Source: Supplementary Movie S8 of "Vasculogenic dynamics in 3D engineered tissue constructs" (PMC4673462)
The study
The authors seed human umbilical vein endothelial cells (HUVECs) and human dermal fibroblasts in fibrin on macroporous PLLA/PLGA scaffolds, then film the constructs live by confocal microscopy and measure endothelial shape over time.

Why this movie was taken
It appears to belong to the image-based quantification of the endothelial population. Left: z-projection of fluorescent HUVECs (GFP or RFP), in greyscale. Right: the same field with what appears to be the Angiotool overlay; by that software's usual convention, yellow outlines the detected endothelial area, red is its skeleton and blue dots are junctions (the paper does not give this colour key). Fibroblasts are not visibly labelled. Stacks were taken once per hour; many file frames are repeats. No clock or scale bar is visible. The paper does not describe this movie individually: it is most likely a young, untreated construct filmed for several days from about day 3 after seeding, but age and treatment (the study also uses the VEGFR2 inhibitor SU5416) are unsure.

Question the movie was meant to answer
How do the arrangement and shape of the endothelial structures, and their software tracing, change over time, if at all?

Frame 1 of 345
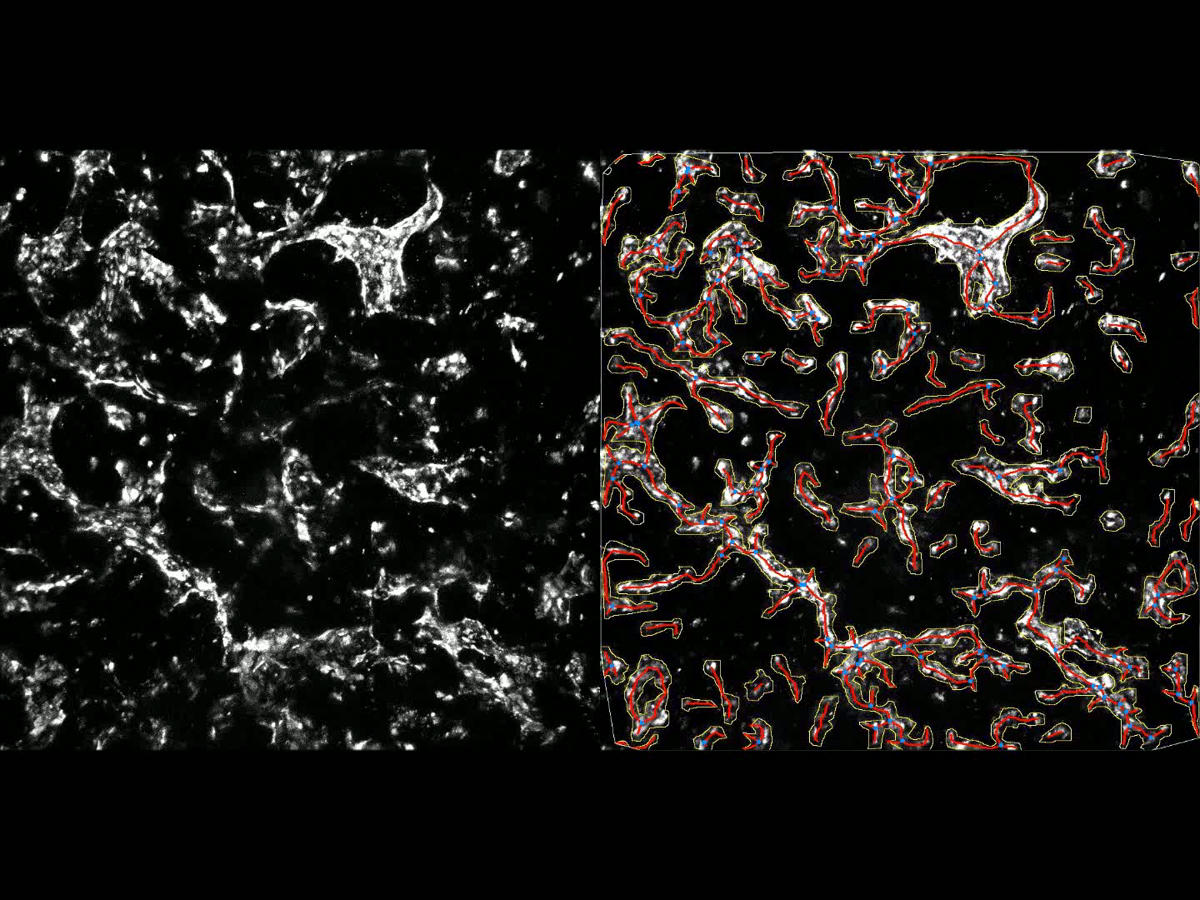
HUVECs are being asked to build a vessel network from dispersed cells, as in vasculogenesis. In such cocultures, endothelial cells generally spread and migrate through fibrin, meet, join through VE-cadherin junctions and form cords that can later hollow into tubes. VEGF drives much of this through VEGFR2, while fibroblasts supply growth factors and matrix and can take on a supporting, mural-like role. Here only the endothelial cells carry the fluorescent protein, so the dark spaces probably hold fibroblasts, fibrin and scaffold polymer rather than being empty.

The population has already begun to assemble but is not yet one network. Many cells have joined into multicellular strands, including a long, branching cord through the lower half and a broad sheet drawn out into tapering arms with concave edges, which suggests cells under tension or stretched around scaffold pore walls. Between these lie numerous short islands and rounded single cells, and the tracing accordingly breaks into many separate skeletons with few closed loops. Some junctions fall inside broad cell sheets, so they need not be true vessel branches, and a projection cannot show lumens or confirm contact in depth. The question now is whether the islands elongate and connect, stay put, or regress.

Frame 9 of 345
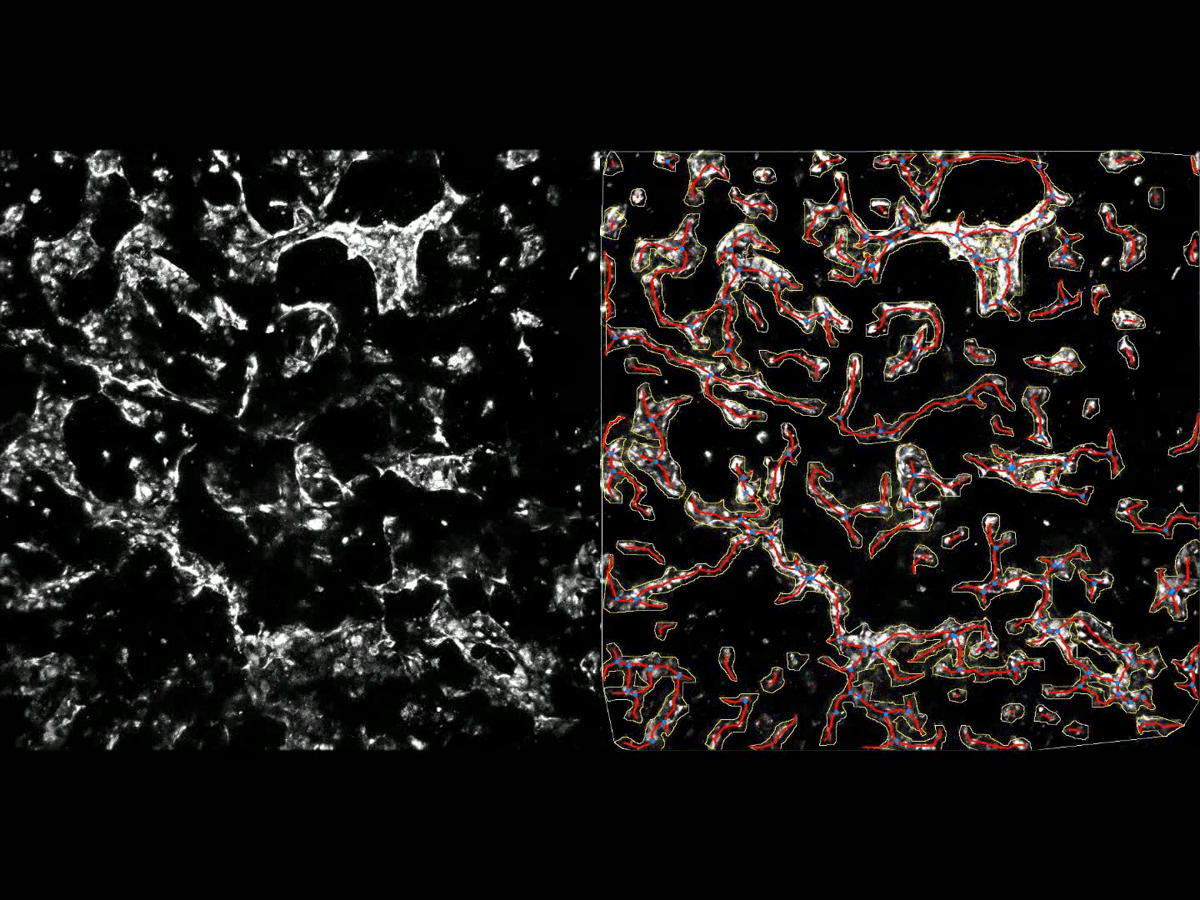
The HUVECs are remodelling contacts locally while the main scaffolding of cords stays put. The first frames repeat, so the changes fall in two updates, probably a few hours apart at most. In mid-field, a short strand and a faint oblique one become a single traced path. Dim endothelial signal already lay along part of that gap, so cells have probably extended or aligned along an existing track, though a brighter signal crossing the detection threshold would look similar. Below it, a cell cluster loses its long downward leg and projects an arm toward its neighbour, so growth in one direction accompanies retraction in another.

The large sheet's upper arm now lies lower and shorter, and its edges are smoother, consistent with actomyosin tension pulling cells into line. A hooked cord also becomes a more even arc. Linking is not one-way: the tracing splits the long cord from the cluster at its upper end although signal still bridges them, so that break is probably only in the segmentation.

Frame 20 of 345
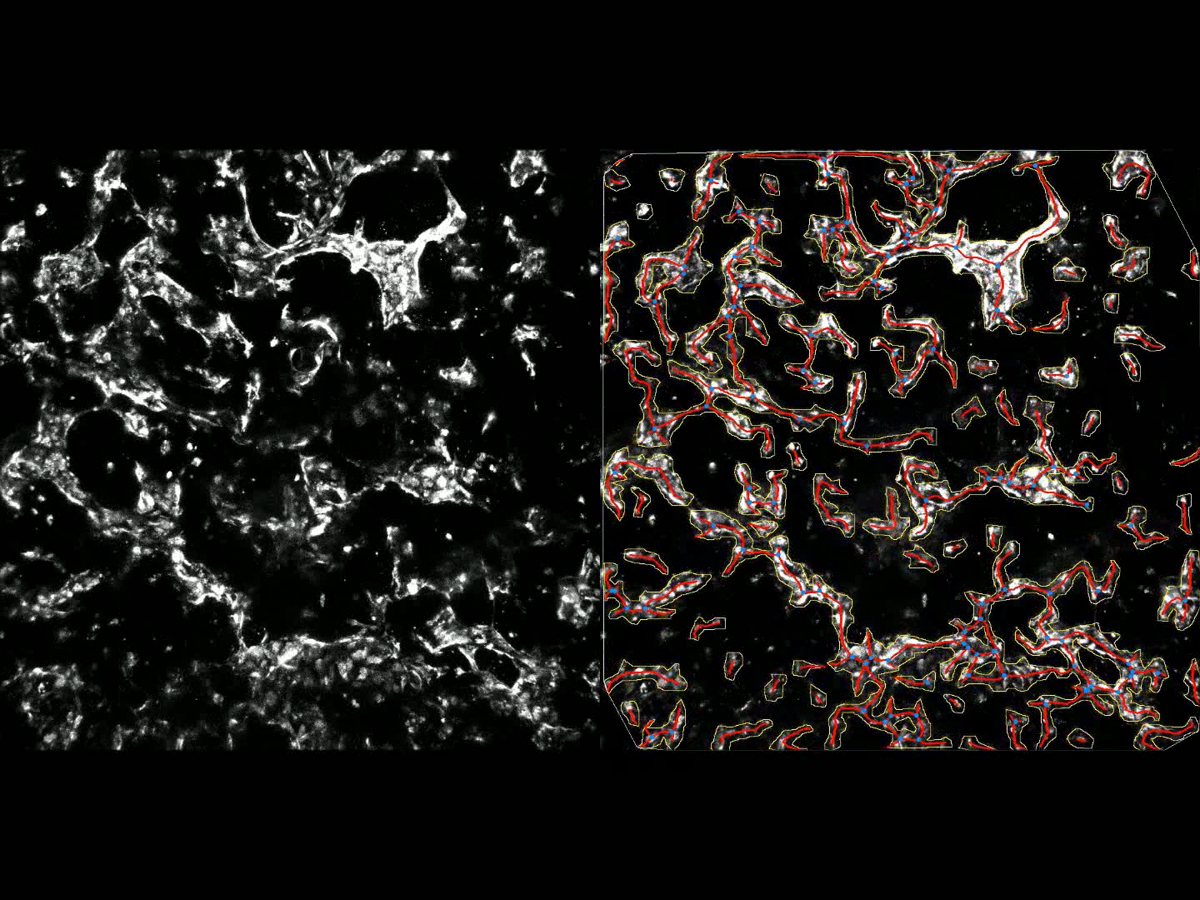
The HUVECs are testing connections, keeping some and losing others, so the network is being sorted as well as extended. The mid-field cluster that had sent an arm toward its neighbour now meets it, and this link persists once made, which suggests a stabilised contact, probably through VE-cadherin. The cord to the left extends to meet the short upright strand, and in the lower field a small branched group becomes continuous with the long cord.

The oblique strand fails: it briefly links to the cluster below, then loses that link while its far part fades into fragments. The joining I reported earlier therefore did not last there, perhaps because thin, sparsely populated bridges retract or drift in depth.

The large sheet keeps its shape, but its arm thickens and brightens and its traced internal gaps disappear, consistent with cells packing together. That also cuts the junction count without any real branch being lost.

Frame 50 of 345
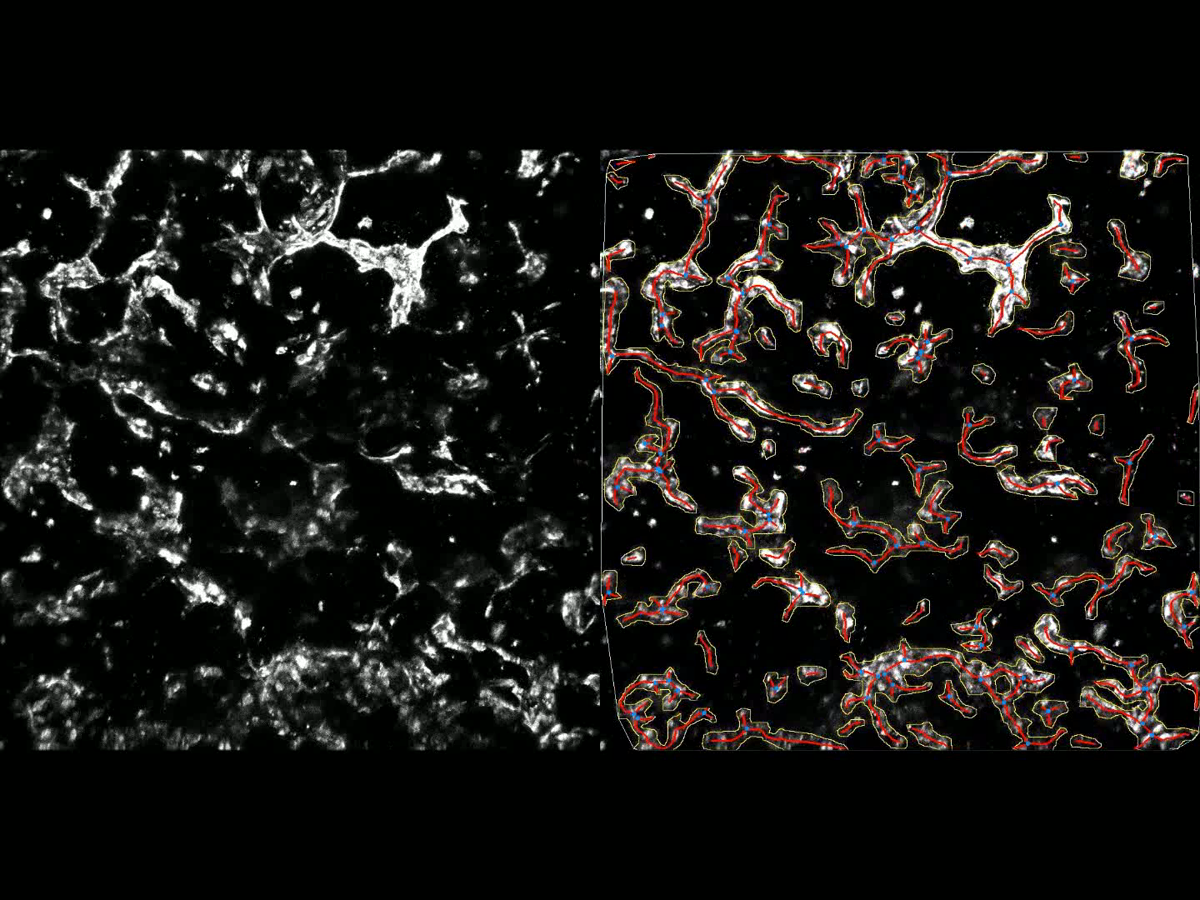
The HUVECs are now consolidating selectively: a few strands tighten into smooth cords while many weaker bridges give way, so the population becomes less connected overall. The mid-field link I called persistent was lost early in this interval, so it was not a stabilised contact. Its right-hand partner then draws in its ragged projections and becomes a smooth spindle, while the upright strand above detaches and shrinks. The left-hand arc likewise becomes a slender, continuous cord, and the large sheet narrows as its upper arm pulls back to a blunt tip.

Elsewhere the long diagonal cord splits into pieces and the lower-right loop opens, while the hooked cord collapses into a compact cluster. Actomyosin tension probably explains both outcomes, condensing well-joined cells but pulling thin bridges apart; local cell loss could add to this. Some breaks are visible in the fluorescence itself, but blurred mid-field signal means depth drift may exaggerate others.

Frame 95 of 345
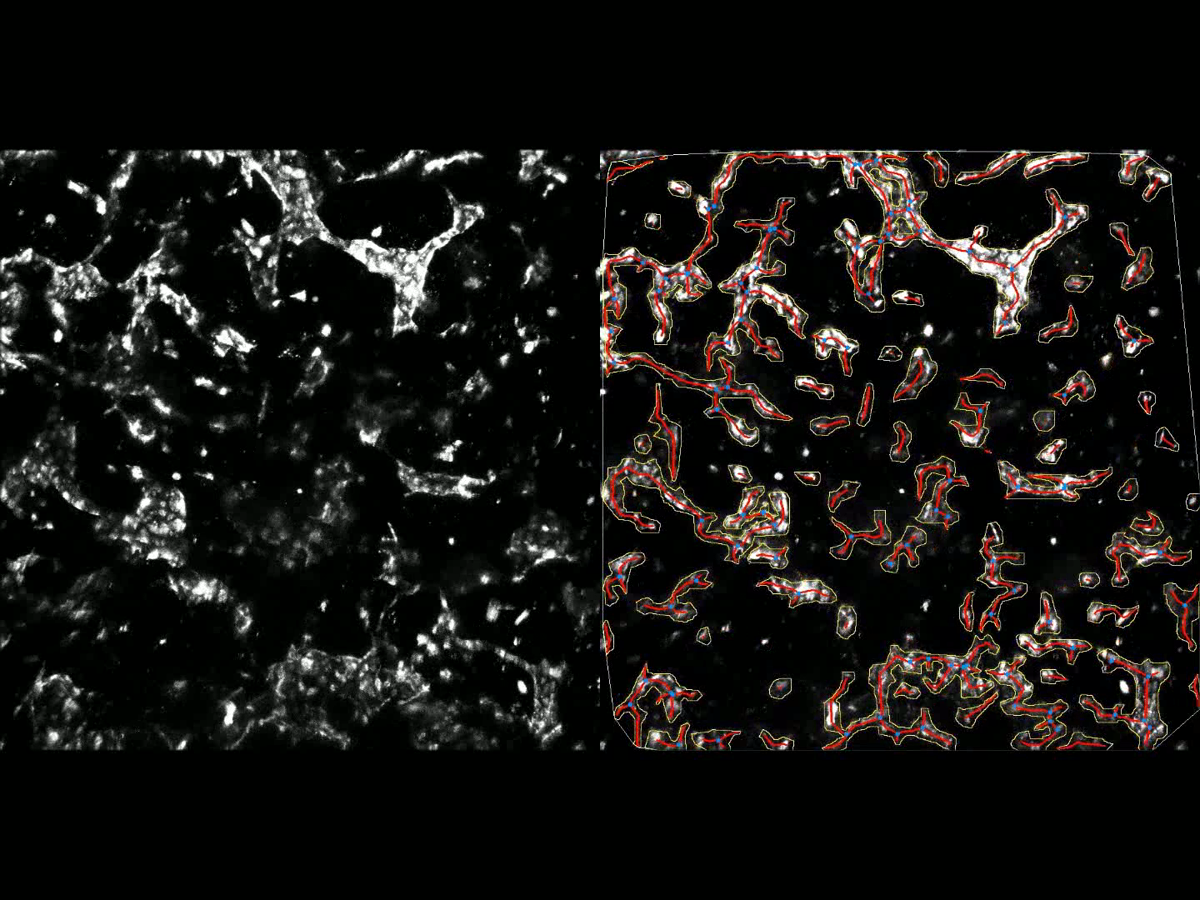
The HUVECs now pack together where they are already dense, while thin cords between these places keep failing. The clearest change is beside the large sheet. Two edge strands with loosely packed cells between them draw together by mid-interval into a compact, cell-filled trunk, while the sheet itself barely changes. The trunk is denser rather than broader, so cells are probably pulled together by shared tension; migration or proliferation may add cells, and drift in depth could add to it. Across the field the endothelial area falls from about 22% to 19%, so this is local packing rather than net growth.

The left-hand patch and the cluster below it are now traced as one along a smooth concave edge, but fluorescence bridged them before, so this contact was kept rather than made.

Thin links are short-lived. The left-hand arc loses its far half, so the slender cord I described as consolidating was not stable. The mid-field spindle links to the curved strand above it for several time points, then separates. An upright island reaches the lower plexus, but its traced bridge later breaks, although faint signal remains. Wider contacts perhaps hold because many junctions share the load, whereas a bridge one or two cells wide can fail when a single cell retracts.

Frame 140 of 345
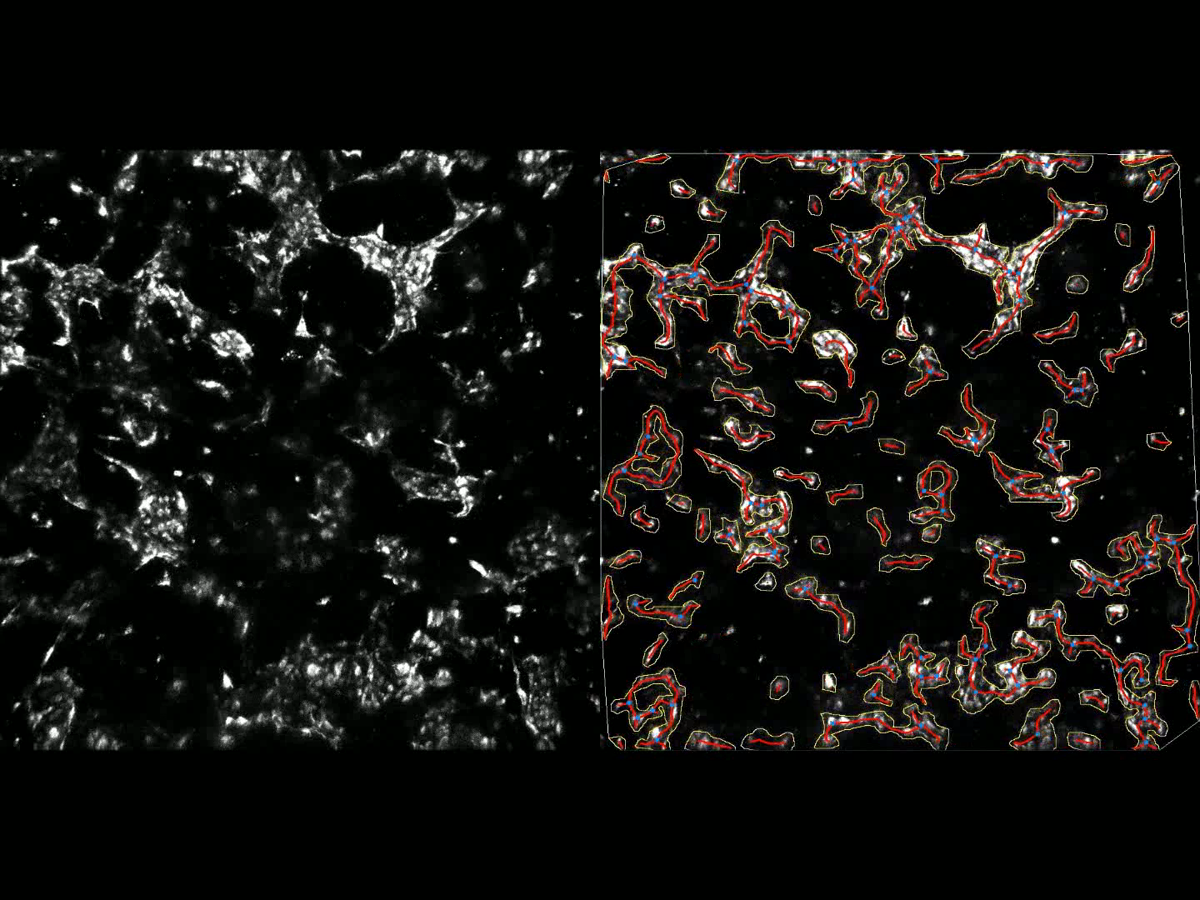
The HUVECs keep exchanging thin links for local, multicellular hubs, and the population stays split into neighbourhoods. The upper-left patch joins its branched neighbour through a short bridge that appears early and lasts to the end of the interval. The branched strand's lower legs let go of the long cord beneath, and by the end what remains of them is traced into a small closed loop with its thicker arm, so cells released from one partner can be kept by another. The long cord itself breaks into islands. Mid-field, two small islands merge into one bent strand.

Width does not guarantee survival: the left-hand patch dims and its traced contact with the cluster below opens late, leaving a tapered arm, which weakens my load-sharing explanation. Some faint signal remains, so depth drift may contribute.

The large sheet holds its position but turns from smooth to mottled with spiky edges, and the trunk's side arm also becomes ragged. Cells may be loosening or sending out protrusions, but the sheet also dims, and less saturated signal alone would reveal more of its texture; neither lumens nor cell death can be read from this. Below the trunk, a lone cell elongates, then becomes triangular without joining, so it stays motile but unrecruited.

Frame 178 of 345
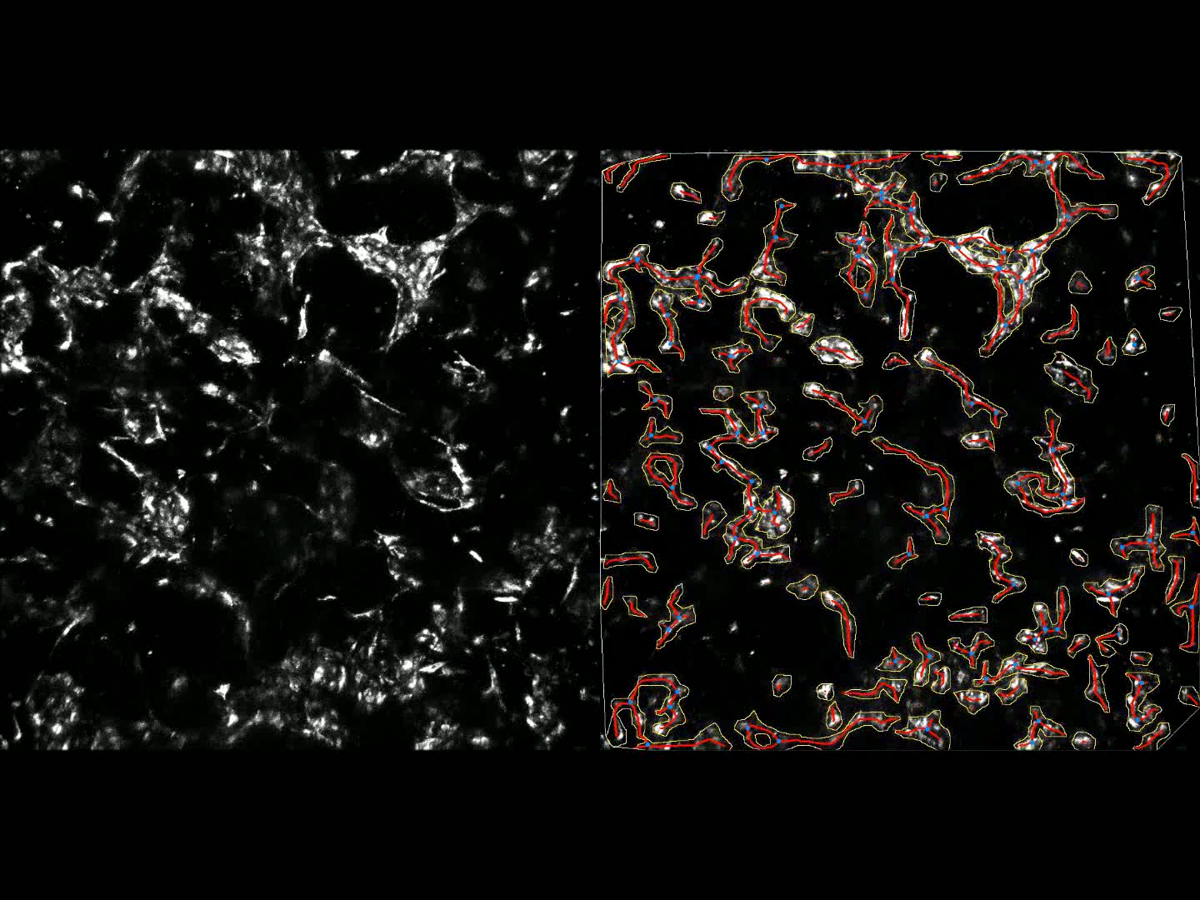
The HUVECs are elongating and aligning, but new reach still seldom becomes lasting connection. Mid-field, the cluster below the trunk sends out a thin, straight process that lengthens over several time points toward the island below. Their traces meet late, then part again, so the cells probably probe along fibrin or fibroblast tracks without forming a contact that holds.

The hooked cluster does better: the small upright island above it joins early and stays joined, while its ragged lower edge becomes a smooth, curved rim. Cells probably align there under tension, perhaps around a fibroblast or scaffold edge; this projection cannot show a lumen. Its link to the island on its left forms and fails.

The lone triangular cell stretches into an upright spindle and is traced into the trunk only at the end, so my "unrecruited" may need revising, though the joining signal is faint. Meanwhile the lower-right plexus briefly reconnects, then breaks into short islands, consistent with retraction or regression, with depth drift possibly contributing.

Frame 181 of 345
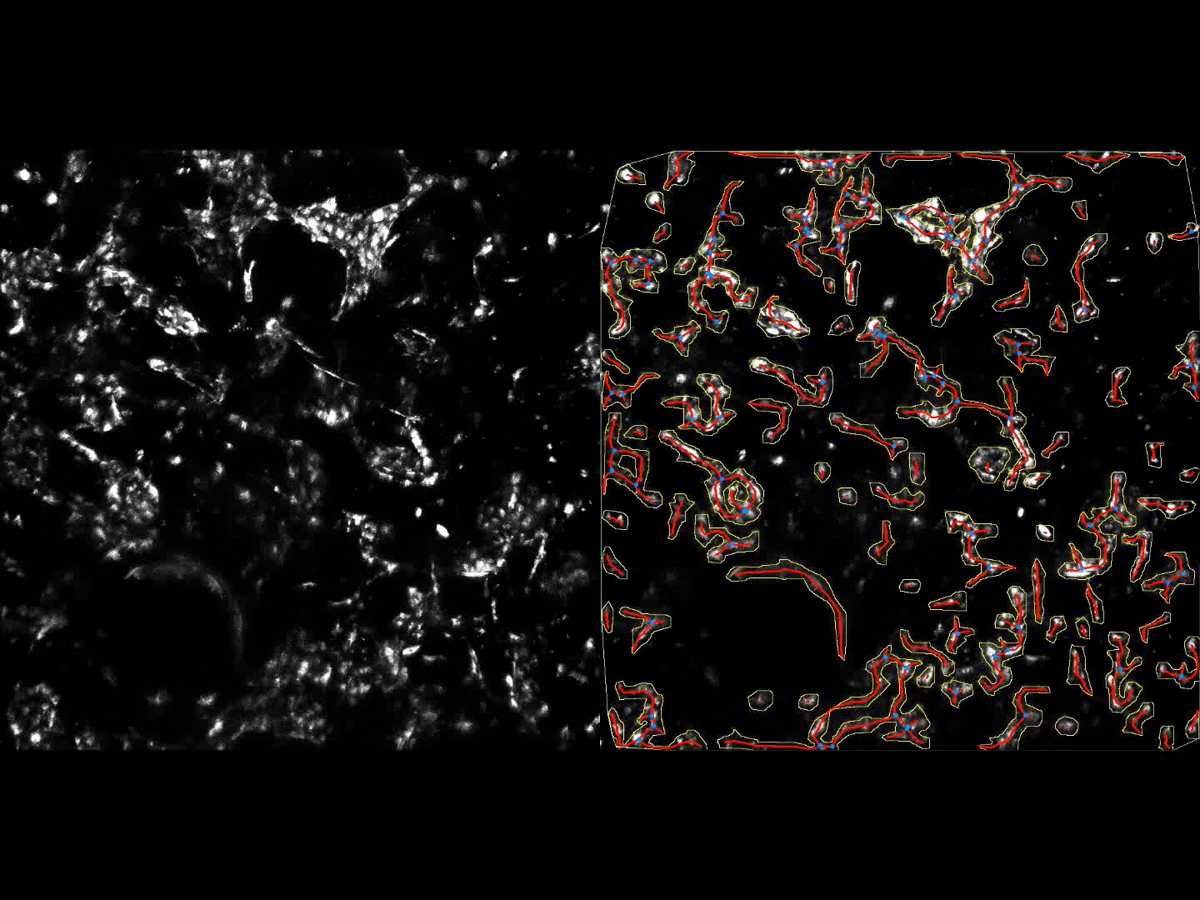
The construct has shifted here between two successive time points, and not rigidly. Landmarks move up and to the left by about a tenth of the field width near the sheet but less than half as far near the lower plexus, as if the tissue had turned by a few degrees and been slightly deformed. So large a displacement in one step is not coordinated migration. In the paper's paired movie of this same field, an "Inhibitor added" label appears over a neighbouring construct two time points earlier, so the cultures were probably handled about now. Depth changes too: the upper edge of the dark lower-left gap carried cells just before and is now a smooth, diffuse arc without cell texture, though still traced as vessel. It is probably a pore edge or bubble seen out of focus. Local gains and losses at this step are therefore unreliable.

Allowing for the jump, the HUVEC neighbourhoods persist. One candidate gain is mid-field, where the thin process from the cluster below the trunk now runs on to the upright part of the hooked cluster, and the tracing joins both, along with the island below. The contact is new and needs to last. The hooked cluster's lower rim is dimmer and traced apart.

The spindle cell is separate from the trunk again, so suggesting it had been recruited was premature. The sheet also loses its traced link to the trunk, though fluorescence still bridges them.

